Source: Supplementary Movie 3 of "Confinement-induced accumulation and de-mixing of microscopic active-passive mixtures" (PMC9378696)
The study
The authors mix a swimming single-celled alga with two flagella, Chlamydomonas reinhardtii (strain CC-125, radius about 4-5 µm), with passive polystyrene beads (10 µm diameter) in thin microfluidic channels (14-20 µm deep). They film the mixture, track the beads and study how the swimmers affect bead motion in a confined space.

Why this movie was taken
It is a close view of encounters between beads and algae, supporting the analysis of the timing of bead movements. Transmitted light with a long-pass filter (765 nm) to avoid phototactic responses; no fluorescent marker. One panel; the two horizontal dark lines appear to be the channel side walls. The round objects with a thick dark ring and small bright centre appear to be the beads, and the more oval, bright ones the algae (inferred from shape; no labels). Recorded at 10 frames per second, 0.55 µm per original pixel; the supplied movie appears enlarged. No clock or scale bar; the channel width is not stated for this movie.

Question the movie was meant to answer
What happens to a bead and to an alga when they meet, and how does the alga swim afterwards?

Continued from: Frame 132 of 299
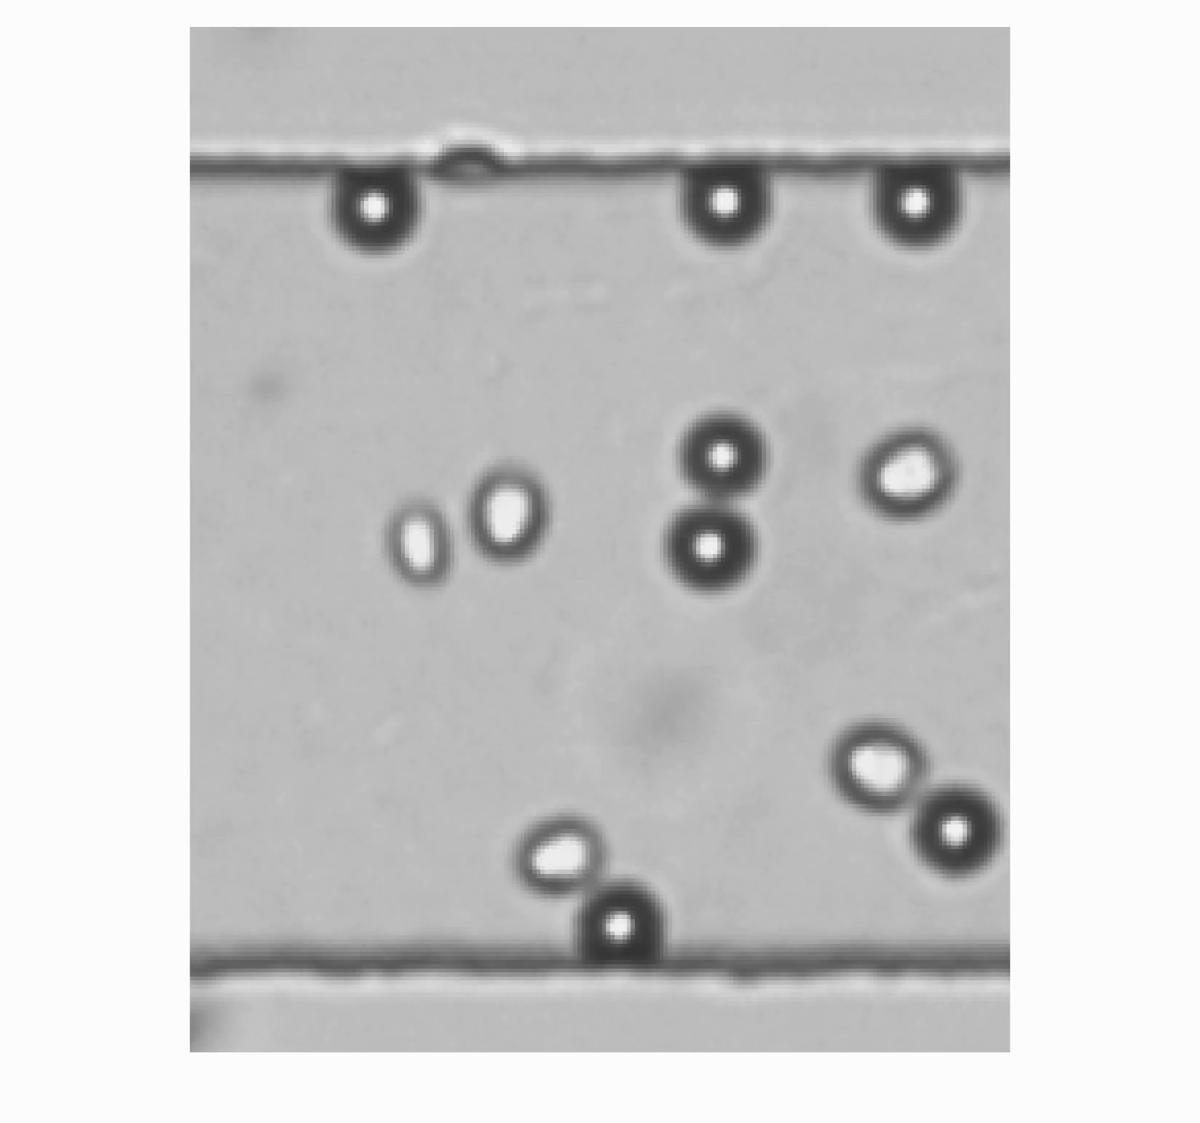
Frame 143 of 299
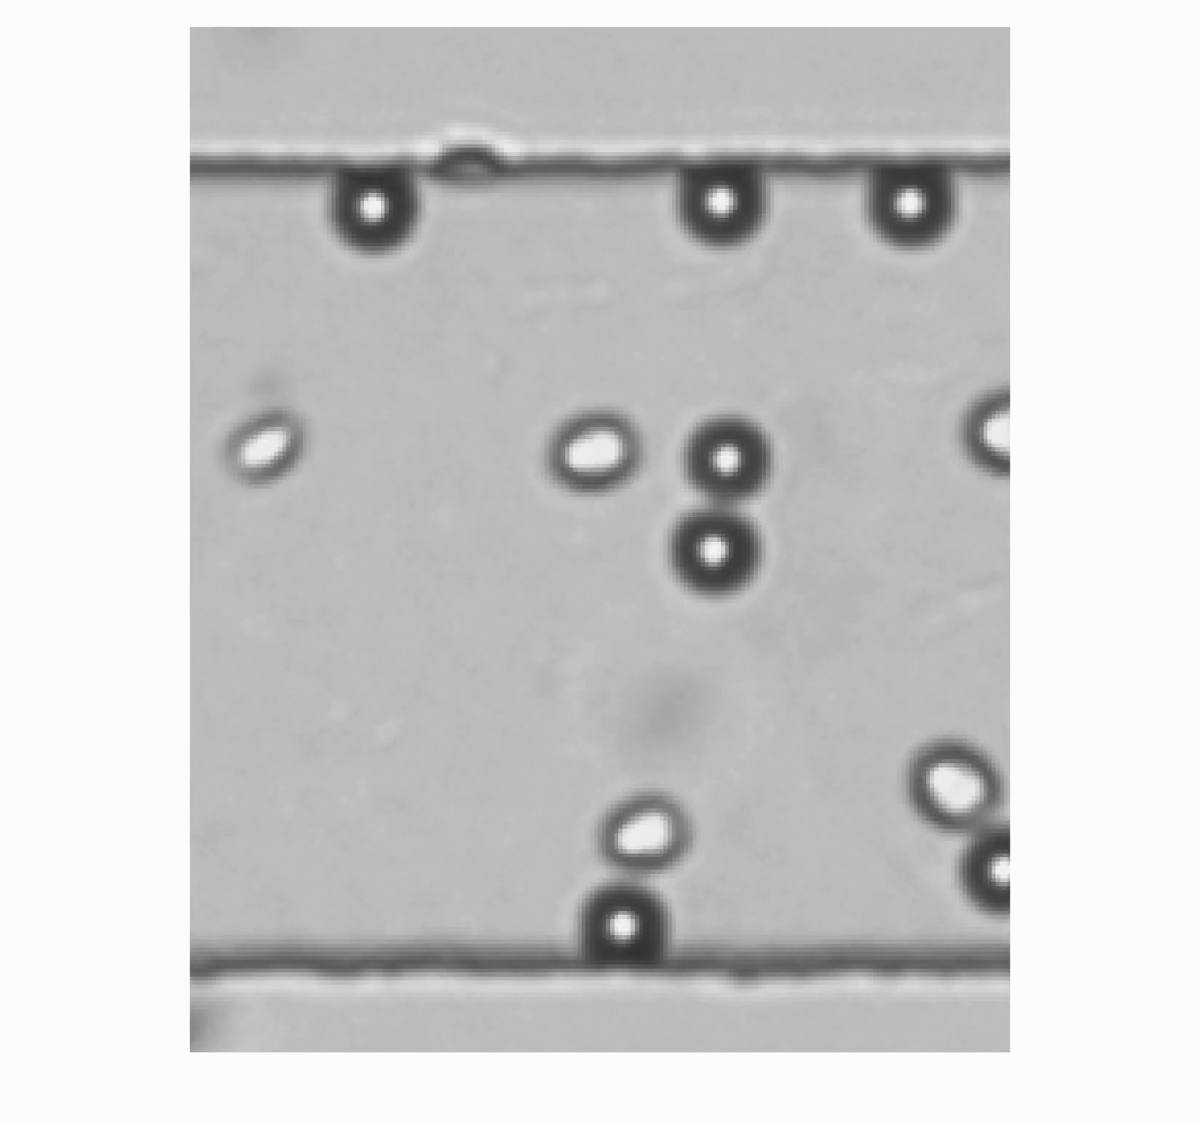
Two meetings now separate by geometry: the largest alga carries its bead, while the other slips over one held beside the wall. The lone bead travels about 8 µm in 1.1 s as its cell advances nearly 11 µm, with about 13 µm between centres throughout, which leaves perhaps 2–3 µm between the surfaces. Thrust through the flagella, the squeezed fluid or the body probably sustains this push. The line between them has rotated by some 20°, so the push is becoming off-centre.

The far-wall bead slides about 1.5 µm forward while its alga is behind it, then returns most of that way as the cell rides over and past it at about 11 µm/s. This supports the slip I expected and suggests that force reverses with the cell's position, probably through backward flagellar flow.

The narrow alga and the first alga turn apart, the narrow one by about 100° and reaching more than 35 µm/s. Flagellar contact is plausible, though both also turn alone. The first cell nears the bead pair, which moves less than 1 µm across the remaining gap of about 7 µm.

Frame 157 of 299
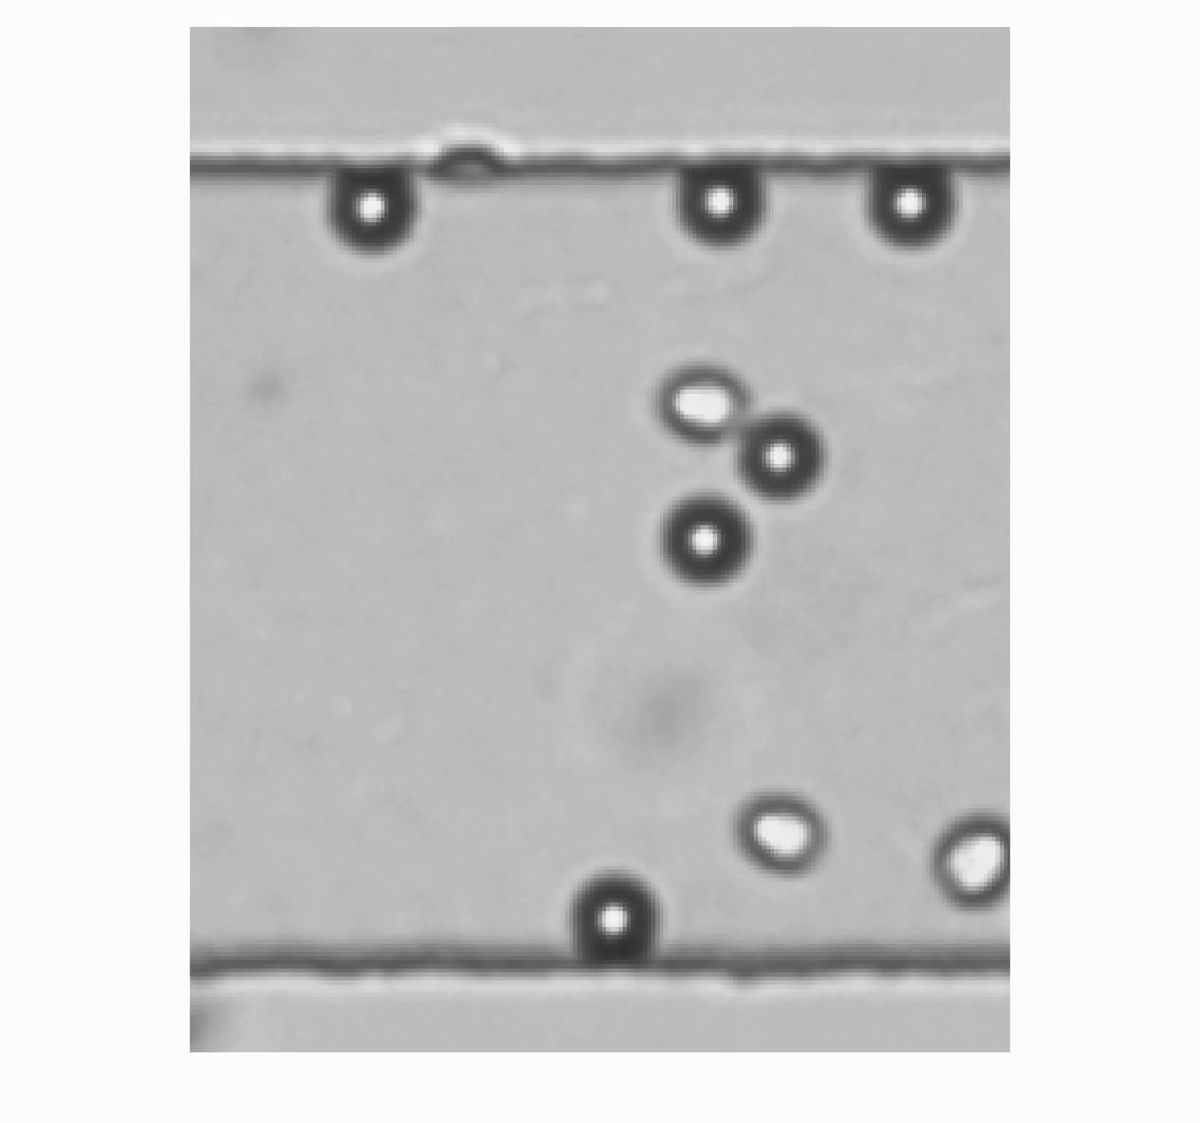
The first alga splits the bead pair instead of carrying it. It nears the upper bead at 14–16 µm/s, then slows to about 9 µm/s as their outlines meet. That bead moves about 7 µm ahead, while the lower one backs up about 2 µm; their axis rotates about 33° and the gap between their surfaces widens from about 2 to 5 µm. This further weakens the case for adhesion. Thrust through the body or unresolved flagella probably drives the upper bead, with backward flow a possible cause of the lower bead's retreat. The cell's own turning almost stops while it pushes, and it is now sliding along the bead's flank, so the push is off-centre.

The largest alga pushes its bead a few micrometres further before the bead leaves view, then curves away with its body rotated by roughly 100°. The end of that contact is unseen.

The alga leaving the far-wall bead holds about 13 µm/s. Its bead backs up more than 1 µm, mostly within 0.5 s, then nearly stops as they separate, consistent with fading backward flow. The cell later turns toward the wall without touching a bead.

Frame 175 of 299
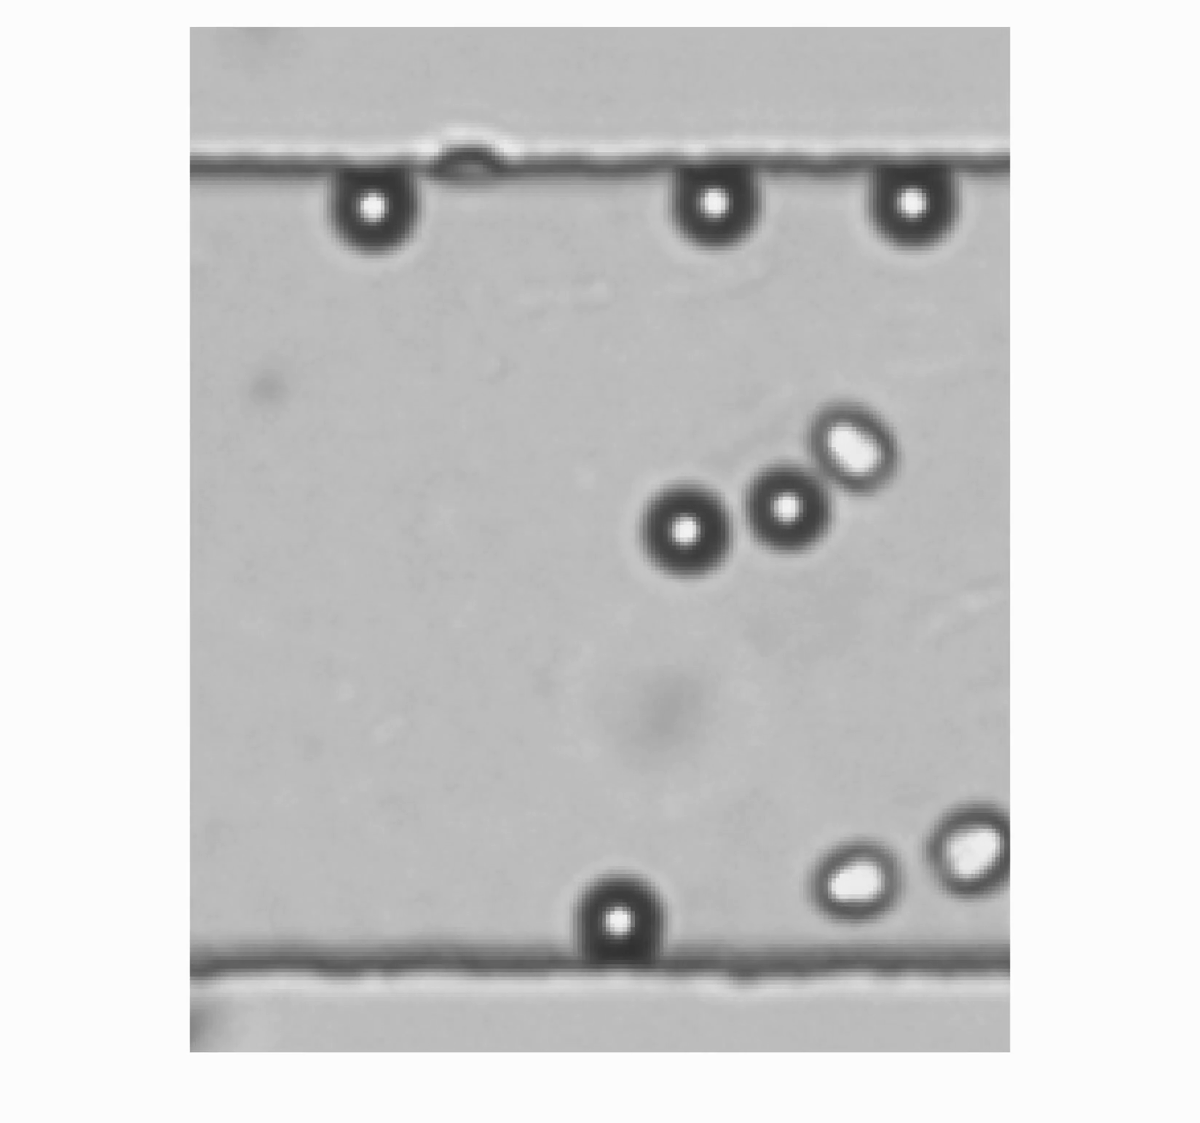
The first alga now moves round the upper bead instead of slipping off it. Over 1.8 s it travels about 105° round the bead with centres about 12 µm apart, leaving perhaps 2 µm between surfaces, and ends with its long axis along the bead surface. Its body itself rotates only about 30°, slower than when it swims freely, and its path through the channel bends no more tightly than its free arcs (radius about 17 µm). The apparent orbit therefore needs no active steering by the bead: a curving swimmer slides past while the bead is displaced beneath it. Touch by flagella or hydrodynamic attraction may still help keep the two close. The cell speeds up from about 9 to a brief 15–18 µm/s, so contact does not stall it. The bead moves about 7 µm, always away from whichever side the cell occupies and fastest mid-orbit, then stalls. The lower bead shifts nearly 3 µm without contact and the pair's axis turns another 35°, probably through squeezed fluid.

Near the far side wall, the alga that left the wall bead slows from about 10 to 3 µm/s and reorients, with roughly 4–5 µm of space to both the wall and the largest alga, which itself barely moves. Flagellar interference between them or with the wall is possible, but an unseen bead could be holding the largest cell.

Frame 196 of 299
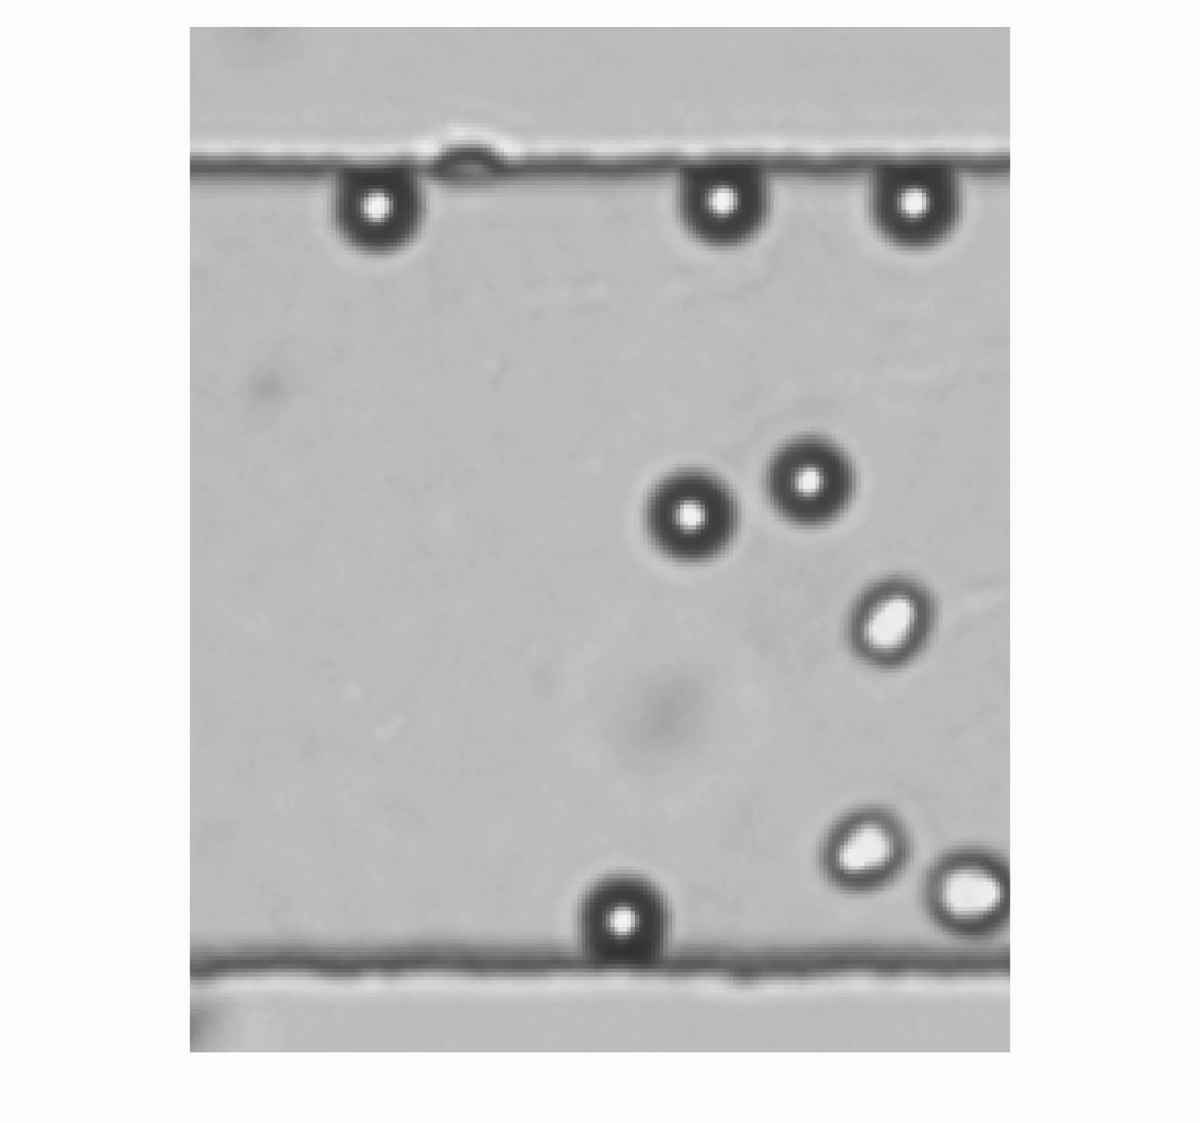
The first alga ends its orbit by leaving, so the bead did not capture it. A clear gap opens within about 0.7 s, and the cell keeps curving through another 65° or so at 10–15 µm/s, its body rotating about 85° with its path. Its arc has a radius near 18–20 µm, much like its path beside the bead, while its body turns more than twice as fast once free. The bend is therefore mostly its own, probably from an uneven flagellar beat, and contact slowed the body's rotation rather than driving it. The upper bead drifts about 4.5 µm largely opposite to the cell's travel, slowing as it departs, which again fits fading backward flow. The lower bead shifts about 2 µm, widening the pair's gap.

Near the far side wall, the two stalled algae wait about 1 s, then move almost together: the smaller slips about 4.5 µm inward and the largest 5.5 µm wallward. The line between them turns nearly 40° while their centres stay 15–17 µm apart. Flagellar contact or coupled flow could make them circle each other; this weakens my suggestion that an unseen bead holds the largest cell.

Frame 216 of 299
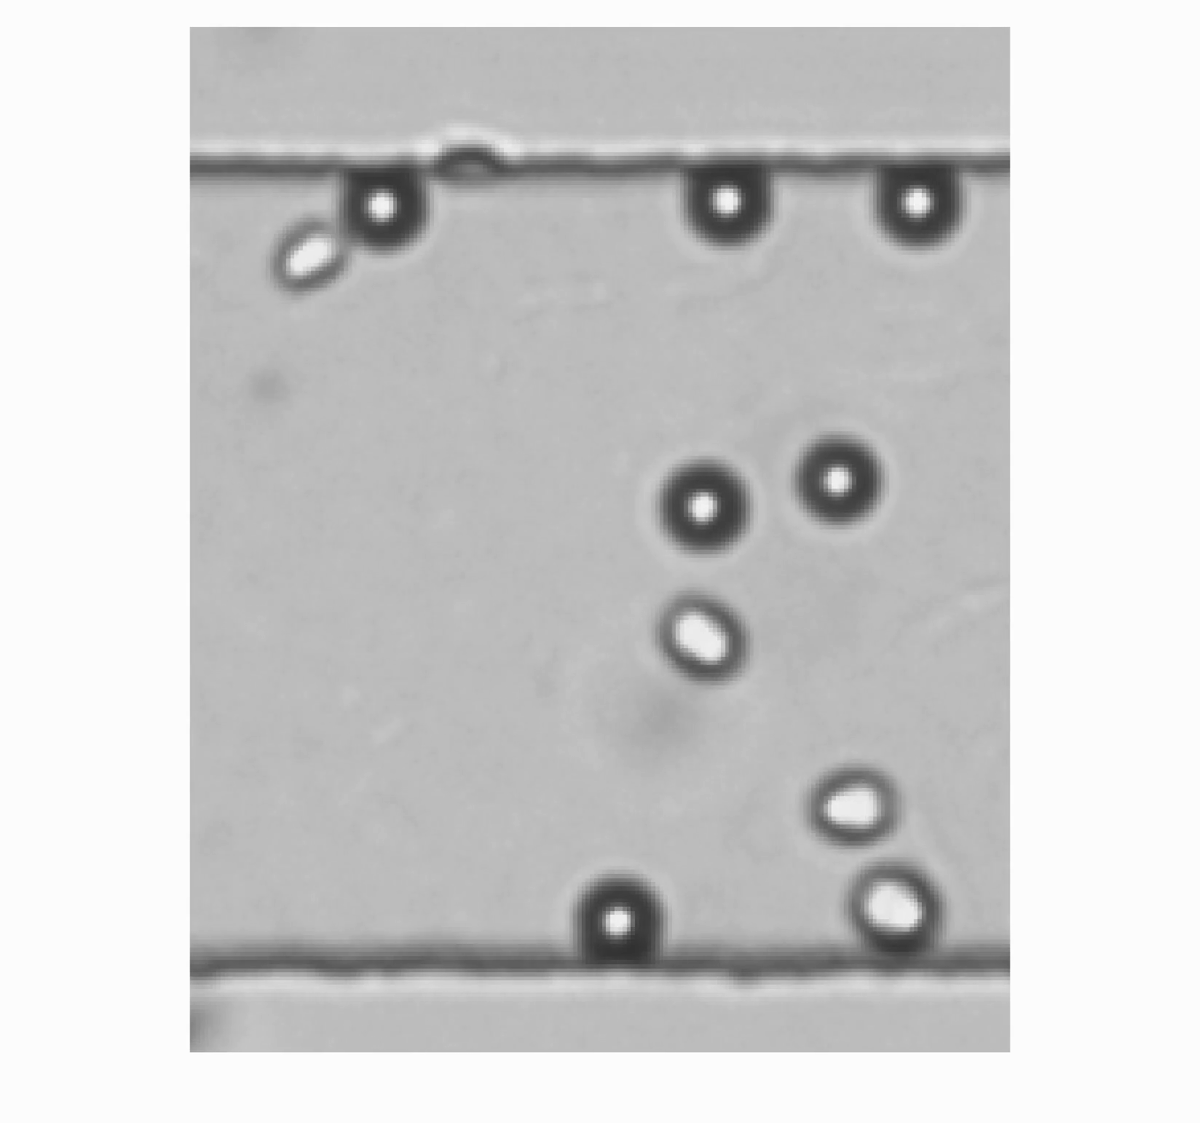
A fast, narrow alga, probably the earlier looping one since it has the same size and enters where that one left, is braked by the first wall-side bead. It drops from 30–38 to about 6 µm/s as its body swings roughly 20° toward the bead and their outlines meet. The bead shifts less than 1 µm, hardly more than its untouched wall neighbours, so it is a near-fixed obstacle so far, probably because the wall adds drag and blocks part of the push.

The first alga keeps curving by some 90° at 12–17 µm/s, clear of the bead pair, further evidence that its turn is largely its own. The farther bead drifts nearly 4 µm, at first at a steady 2 µm/s and opposite to the cell's travel, while the cell stays 22–28 µm from it. Sustained backward flow from a cell that remains in range could explain this; background drift may add, but the wall-side beads move only about 0.5 µm.

The two algae near the far side wall revolve another 45° with centres about 15 µm apart, and both bodies turn the same way by roughly 25–30°. Rotating almost as a unit suggests entangled or adhering flagella, though coupled flow remains possible.

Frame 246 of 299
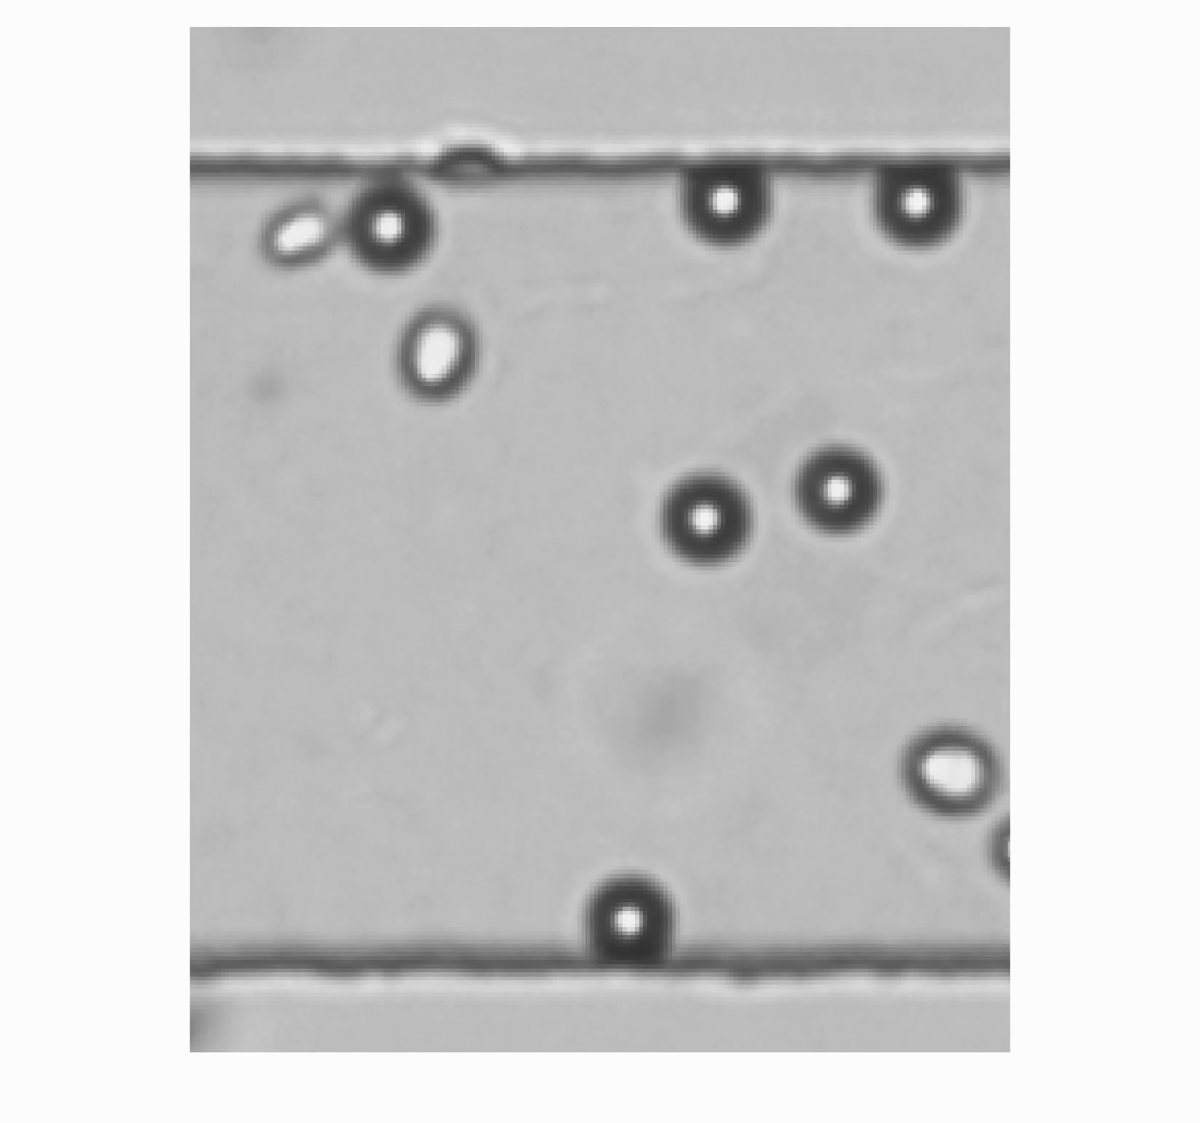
The narrow alga is stalled at the wall bead rather than bouncing off. For about 2.5 s it moves within some 3 µm while its body swings through tens of degrees, and the bead barely shifts. Then the cell backs off slightly and, within 0.6 s, the bead moves about 3 µm, mainly off the wall, toward the approaching first alga. The bead starts while that alga's centre is still about 28 µm away and closing to 18 µm. Flow drawn toward the front of the newcomer probably pulls it; *Chlamydomonas* is known to pull fluid in along its axis. The narrow cell's flagella could also push it out.

The first alga skirts the bead pair at about 18 µm/s without body contact and bends by some 50°. The nearer bead shifts about 2 µm away, then largely returns along the channel, so a passing cell can leave little net displacement.

The two coupled algae revolve some 140° in 2 s, then turn much less and travel together at about 12 µm/s, the smaller leaving view. The largest turns about 165° with the pair, but the smaller's body turns only about 60° in the same 2 s, which favours a flexible flagellar link or flow coupling over the rigid unit I suggested.

